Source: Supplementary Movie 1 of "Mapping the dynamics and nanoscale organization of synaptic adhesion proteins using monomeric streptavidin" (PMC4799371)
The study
The authors develop a small monomeric streptavidin (mSA), coupled to organic dyes, to label membrane proteins that carry a short biotinylated tag (AP), and use it for super-resolution imaging and single-molecule tracking in live cells.

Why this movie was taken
It is part of the basic characterisation of the probe on cultured cells. Live COS cells co-express GFP, AP-SEP-TfR (tagged transferrin receptor) and the biotin ligase BirA-ER; the caption also calls the labelled protein AP-Nlg1, so the target is not fully certain. Red is one GFP image taken at the start and does not update. Green dots are single mSA-Atto 647N molecules at the cell surface, localised and tracked by uPAINT. The caption states a 10 min recording, one image every 2 s, with 200 µM free biotin added after 2 min (marked by a white square). The file has only 90 frames, so the time per frame is uncertain. No scale is given.

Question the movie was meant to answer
How do the number and distribution of surface mSA spots behave over the recording, before and after biotin is added?

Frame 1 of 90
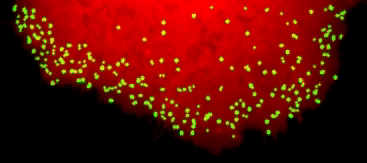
The flattened edge of a living COS cell already carries bound probe in this first frame. In the ER, BirA attaches biotin to the AP tag; the tagged protein (TfR or Nlg1) then travels through the secretory pathway to the plasma membrane, exposing the biotin outside the cell. Each mSA has a single biotin-binding site, so it should mark one receptor without crosslinking its neighbours. In uPAINT, sparse dye-coupled mSA in the medium keeps binding new receptors while older signals are lost to bleaching, unbinding or endocytosis. Free biotin should fill the mSA pockets and block new binding, testing whether the spots depend on biotin recognition and how fast the bound population turns over.

No white square is present, so biotin has not yet been added. Roughly two hundred mSA spots lie on the cell and almost none on the bare glass, which favours binding to the cell over sticking to the substrate. They crowd the thin margin and are sparse over the thicker interior, where GFP in the cell volume is brighter. That probably reflects probe access beneath the cell or the depth of focus and illumination, though receptor enrichment at the edge remains possible. One frame cannot show mobility.

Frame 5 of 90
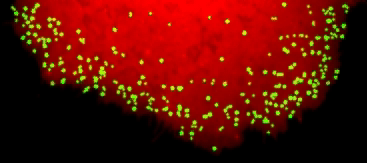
The labelled receptor pool holds a roughly steady size while much of it moves or is replaced. A little over two hundred mSA spots are present, slightly more than in the first frame and concentrated in the thin margin; from one frame to the next a little under half are found again in the same place and the rest are not. Lateral diffusion of receptors in the membrane probably contributes, along with new mSA binding and loss by bleaching or unbinding; spacing this wide in time cannot separate these.

A minority of spots, roughly one in seven, hold their place throughout: a few over the interior, some along the lower margin and one at the right edge. Another appears at the cell's lower tip by frame 3 and stays. These could be receptors held in endocytic structures (plausible for TfR) or tethered to adhesions or the cytoskeleton, though probe stuck nonspecifically would look the same.

No white square has appeared, so this is the pre-biotin baseline. Its small count fluctuations, with most spots still confined to the cell, are what any later decline must exceed.

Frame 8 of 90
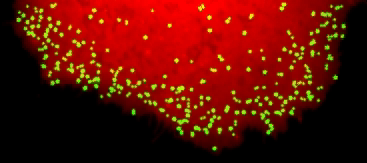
The surface receptor pool stays near its pre-biotin steady state: mSA spots number somewhat over two hundred, remain concentrated along the thin margin, and about half keep their place at each step while the others move or are replaced. New mSA binding must be roughly balancing loss, so the unblocked probe probably still has biotinylated receptors to find.

A slow or immobile fraction is now clearer. The tip spot persists, as do several over the interior; another appears beside one of these at frame 6 and stays. Near the notch in the lower right margin, several neighbouring positions in a short row are occupied again and again. Freely diffusing receptors would be unlikely to do this, so something probably holds them there, such as endocytic structures, adhesions or actin-linked confinement, though probe stuck to the membrane or glass is not excluded. Repeated binding by fresh mSA at the same site would look the same as one long-lived molecule.

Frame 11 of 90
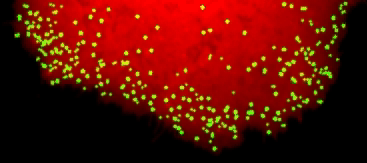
The receptor pool is still at its pre-biotin steady state: somewhat over two hundred mSA spots remain concentrated in the thin margin, with no white square, so binding continues to balance loss.

The interior gives the clearest view of the slow fraction, because few molecules there can be confused with one another. More than ten spots deep in the interior hold their place through all four frames, and one gains a close neighbour at frame 9 that also stays. The tip spot persists too. The margin is not simply mobile: nearly half of its spots also recur in place at each step, against somewhat over half deep inside, although crowding makes some of the margin matches accidental. Held and moving molecules therefore coexist in both regions. Receptors paused at endocytic sites or tethered to the cytoskeleton could explain the fixed spots, as could stuck probe.

Several margin spots touch in short strings that rearrange by the next frame. These may be chance neighbours, or one diffusing receptor localised repeatedly if each displayed image pools several exposures; they are not evidence of stable receptor clusters.

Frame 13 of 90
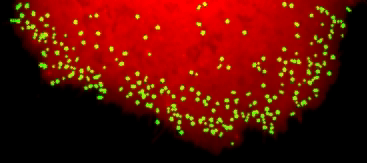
The receptor pool remains at its pre-biotin steady state, with just over two hundred mSA spots, no white square, and binding still balancing loss.

Even slow molecules are eventually lost. The spot at the cell's lower tip, present since frame 3, shrinks at frame 12 and is gone by frame 13. Bleaching, unbinding, internalisation or release into diffusion could each explain this. At least six interior spots stay in place through all three frames, as does a close pair at the lower left margin, so the holding sites outlast the rapid exchange around them.

Some receptors probably enter thin protrusions. A spot appears at frame 12 beside the fine fibres on the lower margin and remains at frame 13, while a short straight string extends outward from the left edge at frame 13. A receptor confined to a narrow membrane tube could trace such a line, but the GFP image does not update, so new protrusions cannot be confirmed and stuck probe remains possible.

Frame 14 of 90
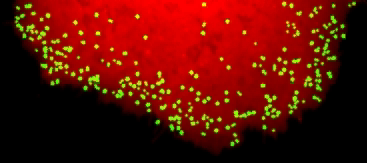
Probe binding and loss still balance at the surface: a little over two hundred mSA spots remain, mostly in the thin margin, and no white square marks biotin addition. In this single step slightly more than half of the margin spots change position, while about two thirds of those deep in the interior, some twenty molecules, stay put; mobile or short-lived molecules and held ones keep coexisting in different proportions in the two regions.

The short string beyond the left edge has vanished. A molecule diffusing along a protrusion or binding only briefly fits that better than probe firmly stuck to glass, although bleaching would also remove it. The spot beside the lower fibres persists, so that site holds its molecule longer.

Near the notch, a linked row of spots fills positions that were only partly occupied before, strengthening the case for a repeatedly visited stretch of membrane. One receptor moving there during pooled exposures or several neighbours could produce it. Close to the lower tip, a small spot from frame 13 is now larger and has neighbours, so this area still receives labelled receptors.

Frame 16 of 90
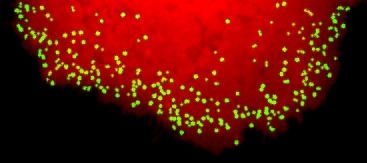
Binding and loss remain balanced before biotin: just over two hundred mSA spots still crowd the thin margin, and no white square has appeared.

Held receptors vary in how long they stay visible. Toward the right side, a tight triplet between notch and interior keeps its arrangement throughout, and three spots of a nearby group also persist while two neighbours disappear by frame 16. Several deep interior spots vanish at frame 15, yet a new one appears there and remains. This piecemeal replacement suggests each molecule is lost independently, probably by bleaching, unbinding, internalisation or release into diffusion. The spot beside the lower fibres is also gone by frame 16.

The linked row near the notch breaks up immediately, although spots continue to occupy that margin. It was therefore transient, and my earlier case for a repeatedly visited stretch of membrane is weaker: high local density with chance alignment, or a moving receptor, could explain it.

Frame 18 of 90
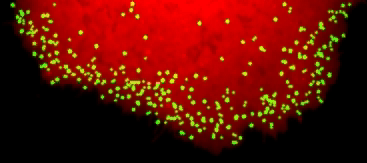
Binding still matches loss in the surface receptor pool: somewhat over two hundred mSA spots remain, mainly along the thin margin, and no white square marks biotin addition. If the 90 frames span the full 10 minutes evenly, biotin is due about now, so this is probably one of the last baseline readings; no blocking is visible yet.

Newly held molecules show how the slow fraction is refilled. Several interior spots that appear at frame 17 are still in place at frame 18, including one beside a long-held spot near the right margin, as is a neighbour of the lower-tip spot. Fresh mSA binding to an already confined receptor, or capture of a diffusing one, could explain this, as could probe sticking. Meanwhile the right-hand triplet loses its middle member while its neighbours stay, supporting independent loss.

A short straight string along the lower-left margin appears only at frame 18, so a moving receptor or chance alignment remains the likely explanation.

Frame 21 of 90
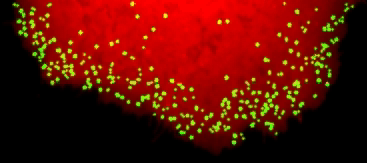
Binding and loss still balance: somewhat over two hundred mSA spots remain, mostly in the thin margin, with neither a fall in number nor a white square. Frame 18 was therefore not a confirmed end of the baseline. Evenly sampling 10 minutes would put biotin near frame 18, whereas 2 s per frame would put it near frame 60.

The sparse interior now offers a possible view of one receptor moving. A spot shifts stepwise toward a stationary neighbour during frames 18–20, then nearly stops beside it. Diffusion followed by confinement, perhaps at an endocytic site, could explain this, but so could loss and fresh binding nearby. At least seven other interior spots and the lower-tip spot hold position throughout.

Above the notch, spots form a ring at frame 19 that partly persists at frame 20 and fills in by frame 21. Receptors may briefly skirt an obstacle such as an adhesion, but chance crowding is equally possible.

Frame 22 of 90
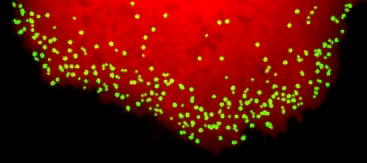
Probe binding still keeps pace with loss: somewhat over two hundred mSA spots remain, mostly along the thin margin, and no white square marks biotin addition.

The crowd of receptors above the notch, which had filled in by frame 21, disperses in this single step. Its dense centre thins out, while a looser group now occupies membrane nearer the right margin. My earlier suggestion that receptors were skirting an adhesion is therefore weaker; mobile or briefly bound molecules crowding by chance explain it better. Two sites at the notch edge stay occupied, as does the lower-tip site, so held molecules persist amid this exchange.

At least eight interior spots also keep their places, including a close pair. Three more appear where the interior was empty, so some biotinylated receptors are reached by probe there too, by fresh binding or by diffusion from the margin. One long-visible interior spot shrinks, perhaps because its molecule was lost partway through pooled exposures.

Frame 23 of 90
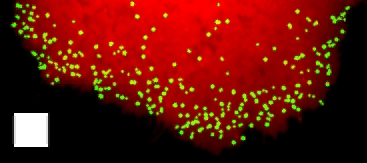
Free biotin now enters the bath: the white square appears for the first time, ending the baseline. The surface receptor pool has not yet responded. Somewhat over two hundred mSA spots remain, still crowding the thin margin and rearranging there. No immediate drop is expected if biotin mainly fills mSA still in solution: molecules already on receptors should persist until they bleach, unbind or are internalised. Biotin also has to mix through the medium.

At least eight interior spots hold position, as do two near the lower tip, so addition has not abruptly displaced the held molecules. Several new interior spots appear, probably by binding just before or during mixing, or by diffusion from nearby membrane.

If the square marks exactly 2 min, each frame represents roughly 5–5.5 s, and 90 frames would span about 8 min; neither of my earlier timing estimates fits exactly.

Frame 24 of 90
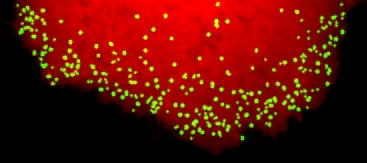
The surface population is not yet depleted at the first frame after biotin addition: somewhat over two hundred mSA spots remain, still densest in the thin margin, where about half keep their place and half do not, as before. The white square has gone, so it marked the moment of addition; biotin should stay in the bath.

More than ten interior spots hold position, and one of the two molecules near the lower tip remains while the other disappears, within baseline turnover. Biotin therefore does not promptly strip bound mSA off receptors. Slow release would explain this and fits the nanomolar affinity reported for a monomeric streptavidin (Kd 2.8 nM, PMC10533843), although affinity alone does not give a release rate. At 200 µM, biotin should fill free mSA within seconds once mixed.

A few spots still appear at interior sites that were empty. These may be late binding before mixing is complete, or already labelled receptors diffusing in, so they cannot show that blocking has failed. The real test is whether arrivals dwindle while bleaching, unbinding and internalisation continue.

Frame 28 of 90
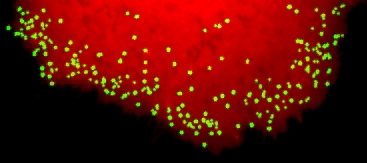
Loss of visible mSA now begins to outpace arrival: spots stay at baseline level through frame 26 (about 210–230), then fall to just under two hundred at frame 27 and about 180 at frame 28, below the baseline fluctuations. Coming four to five frames after biotin, this fits blocked recruitment, with biotin filling free mSA while labelled receptors are lost by bleaching, unbinding or internalisation. Two low frames are only a start, and rinsing or probe dilution during addition could contribute.

Bound molecules are not stripped off together. At least eight interior spots and one at the lower-left corner stay put, while others vanish one by one, in different frames. New interior spots still appear, by residual binding or diffusion of labelled receptors. About half of the spots still change position at each step, so mobile labelled receptors probably keep redistributing while the pool begins to shrink.

At the left edge, a spot steps outward over frames 25–28, plausibly one receptor diffusing along a thin protrusion, though successive molecules could mimic this.

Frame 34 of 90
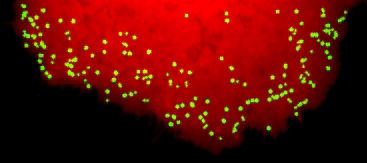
The visible mSA population keeps shrinking: about 180–190 spots at frames 28–29 fall to roughly 145–160 by frames 31–34. The loss is gradual and now exceeds baseline flicker, strengthening the case that biotin blocks recruitment while labelled receptors are lost by bleaching, unbinding or internalisation.

The size of this loss helps to separate movement from exchange. The pool shrinks by only about seven spots per frame between frames 28 and 33, yet some 70–90 spots change position at each step. If recruitment is largely blocked, most of the rearrangement is probably labelled receptors diffusing, or dyes blinking, rather than one probe replacing another. Residual binding could still supply some new positions.

At least five interior spots and one near the notch hold position. Losses remain individual: the lower-left corner spot is gone by frame 30, and one member of a stationary interior pair disappears at frame 34 while its partner stays. Another interior spot appears at frame 30, holds, shrinks at frame 33 and is gone at 34.

The spot beyond the left edge seems to step back toward the cell over frames 28–30. That favours a receptor moving along a protrusion over stuck probe, although its identity is uncertain between frames.

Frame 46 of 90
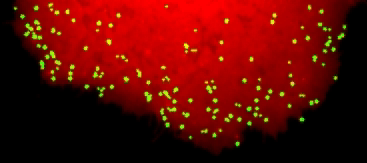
The visible mSA population is shrinking further, but slowly and unevenly: about 150 spots at frame 34, brief rises to about 170 at frame 35 and 160 at frame 38, then roughly 135–145 across frames 41–46. Blocked recruitment still explains the overall decline, but the rises and the near-level end of this interval show that bound probe leaves slowly, that some spots are still being replenished, or both; dyes returning from a dark state could also add spots briefly.

Held molecules support slow loss. Two interior spots stay in place from frame 34 to 46, and a site at the right edge is occupied from frame 36 in all but one frame. Above the notch, a diagonal row of spots keeps its arrangement through frame 38, then loses members one at a time. These receptors were probably tethered along a common structure, though this is not proof of one.

Other interior sites gain lasting spots as late as frame 40. Capture of already labelled, diffusing receptors could explain this even with free mSA blocked; residual or nonspecific binding remains possible. A ring near the right margin appears only at frame 40, so chance crowding or one moving receptor is likelier than a stable cluster.

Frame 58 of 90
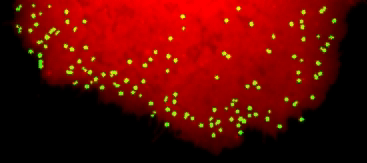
Visible mSA keeps declining, but only slowly: roughly 130–145 spots at frames 46–48 become about 105–120 by frames 56–58, and the latest dip and partial recovery are within flicker. Blocked recruitment still fits the overall trend. The shallow slope suggests that bound probe is long-lived, that residual binding or diffusing labelled receptors still supply spots, or both.

Held molecules show both loss and replacement. One deep interior spot, one nearer the left margin and one at the lower right margin stay put throughout, while those at the notch and right edge are visible until frame 54 and gone by 56. Two close interior neighbours settle separately, one at frame 47 and the other at frame 49, and both remain to 58; another nearby spot joins at frame 50. Separate arrivals fit capture of single, already labelled receptors without new mSA binding, though residual or nonspecific binding remains possible.

At the left corner, spots line the cell edge from frame 52 and partly contract into a short bar by 58. Receptors may be moving along or lingering in edge membrane there, but chance crowding is not excluded.

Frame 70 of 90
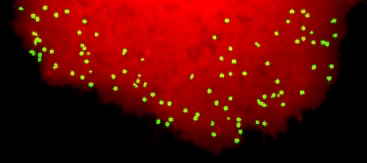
Surface mSA keeps thinning slowly: about 105–120 spots at frames 56–58 fall to roughly 90–100 over frames 64–70, with little further loss after 64. This fits blocked recruitment with slow removal by bleaching, unbinding or internalisation. The shallow tail could be long-lived bound probe, residual binding or both.

What survives includes more visibly held molecules: nearly 60% of spots now keep their place from one frame to the next, against about half before biotin, even though a sparser field gives fewer accidental matches. The deep interior and left-side spots stay put throughout, as do one near the lower tip, one beside the lower fibres and one at the notch, which is occupied again. More spots join the notch from frame 62 and form a short, lasting column, while three interior spots appear at about frame 66 and remain to 70. Capture of diffusing, already labelled receptors would explain these late arrivals, but residual or nonspecific binding remains possible.

The left-corner bar breaks up by 62, and an arc there at 64 and a tight lower-margin group at 68 each vanish by the next view, arguing against stable clusters.

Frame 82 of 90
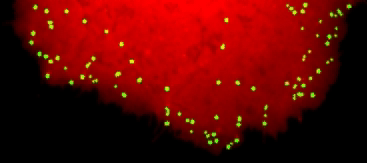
Visible mSA is still thinning, but only slightly: roughly 90–95 spots over frames 70–74 become about 75–85 over frames 76–82, with most of the change near frame 76 and flicker afterward. Blocked recruitment with slow loss still fits, although a tail this shallow could include residual or nonspecific binding.

The interior shows slow loss most clearly. In a small group of stationary molecules, one is gone by frame 74, two more by 76 and a fourth by 80, as expected if each bleaches, unbinds or is internalised independently. Meanwhile the deep interior and left-side spots, a notch pair, and those near the lower tip and fibres hold throughout, although the notch column loses a member after 74.

At the left corner, a touching pair and a nearby spot appear by 74. The pair stays together until 80, then separates slightly by 82. My doubt about lasting groups was therefore too broad: some neighbours persist for several frames, probably held at a shared edge site, though stuck probe remains possible.

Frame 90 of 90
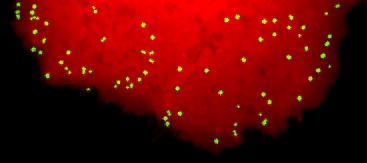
The visible surface pool ends at roughly a third of its baseline: mSA spots rise briefly from about 83 at frame 82 to about 90 at frames 83–84, then fall to about 70 at frames 88–90, against somewhat over two hundred before biotin. Blocked recruitment with gradual loss of bound probe still best explains this, since bleaching, unbinding and internalisation were also acting during the steady baseline. The movie has no biotin-free control, however, and the remaining spots show that residual binding cannot be excluded.

Losses fall mostly at the margin. The crowd near the lower tip thins to a few molecules, while the deep interior, lower-left corner and notch spots hold throughout. Held molecules are lost too: the long-lived left-side spot, in place since frame 57, is last seen at frame 84. New interior spots also settle, one from frame 83 to the end, plausibly by capture of already labelled receptors.

Near the tip, one fixed site goes dark at frame 83, reappears at 84 and outlasts its neighbour; the fibre site is similarly empty only at frame 86. Disappearance is therefore not always permanent loss: dye blinking, recapture or rebinding could refill a site.

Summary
BirA in the ER biotinylates the AP-tagged protein (TfR or Nlg1), which reaches the plasma membrane and binds mSA from the medium. Through frame 22, about 200–235 mSA spots held nearly steady, mostly along the thin margin, so new binding balanced loss. About half recurred in place from one frame to the next, and a smaller fraction stayed for many frames.

Biotin was added at frame 23. If that is 2 min, each frame is about 5–5.5 s. Spots did not drop at once: they stayed at baseline level to frame 26, reached about 180 after roughly 25 s (frame 28), 150 by about 1 min (frame 34), roughly half of baseline by about 3 min (frames 56–58), and 70–75 at the end, about 6 min after addition. Biotin probably filled the pockets of free mSA, stopping recruitment, while bound molecules were lost individually by bleaching, unbinding or internalisation. Even in the steepest part (frames 26–33), net loss was about ten spots per frame, whereas 70–115 changed position at each step. If recruitment was blocked, most rearrangement is therefore probably movement or blinking rather than exchange of probe.

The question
The movie answers this partly. It shows a stable number before biotin (frames 1–22), then a gradual, uneven fall to about one third (frames 27–90). Spots stay almost entirely on the cell. All regions thin, the margin somewhat more than the deep interior, so the survivors are sparser and slightly more evenly spread. This supports binding through the biotin pocket and slow removal of bound probe.

It does not prove blocking: there is no biotin-free control, and rinsing, probe dilution or cumulative bleaching could contribute. Residual or nonspecific binding may feed the tail. Touching spots are undercounted, frame time is uncertain, and wide spacing prevents reliable measurement of diffusion.

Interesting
1. In the last ten frames the deep interior keeps about 45% of its baseline spots and the margin about 34%. The interior holds only some 15 spots by then and fell at least as fast at first (frames 27–34), so the difference is modest and late. The margin may depend on fresh binding, while interior molecules stay longer; diffusion inward could also contribute. Confidence: moderate for the pattern, low for the cause. Test: measure regional arrival rates and dwell times, with and without biotin, under matched illumination.

2. Some sites outlast ordinary molecules. One deep interior site is occupied in all 90 frames, and another interior site fills, empties and refills repeatedly between frames 1 and 77. They may be endocytic structures or points of tethering to actin or adhesions; stuck probe, or several dyes at one spot, could explain the permanent site, and blinking could explain brief gaps. Confidence: high that sites persist, low on identity. Test: co-image clathrin, actin and paxillin, and use cells without the AP tag or BirA.

3. New spots settle long after biotin, one from frame 83 to the end, and a dark site near the tip reappears at frame 84. Already labelled receptors could be captured, or dyes could blink or rebind. Confidence: moderate for arrivals, low for mechanism. Test: wash out free mSA, track faster, and compare with mSA pre-saturated with biotin.

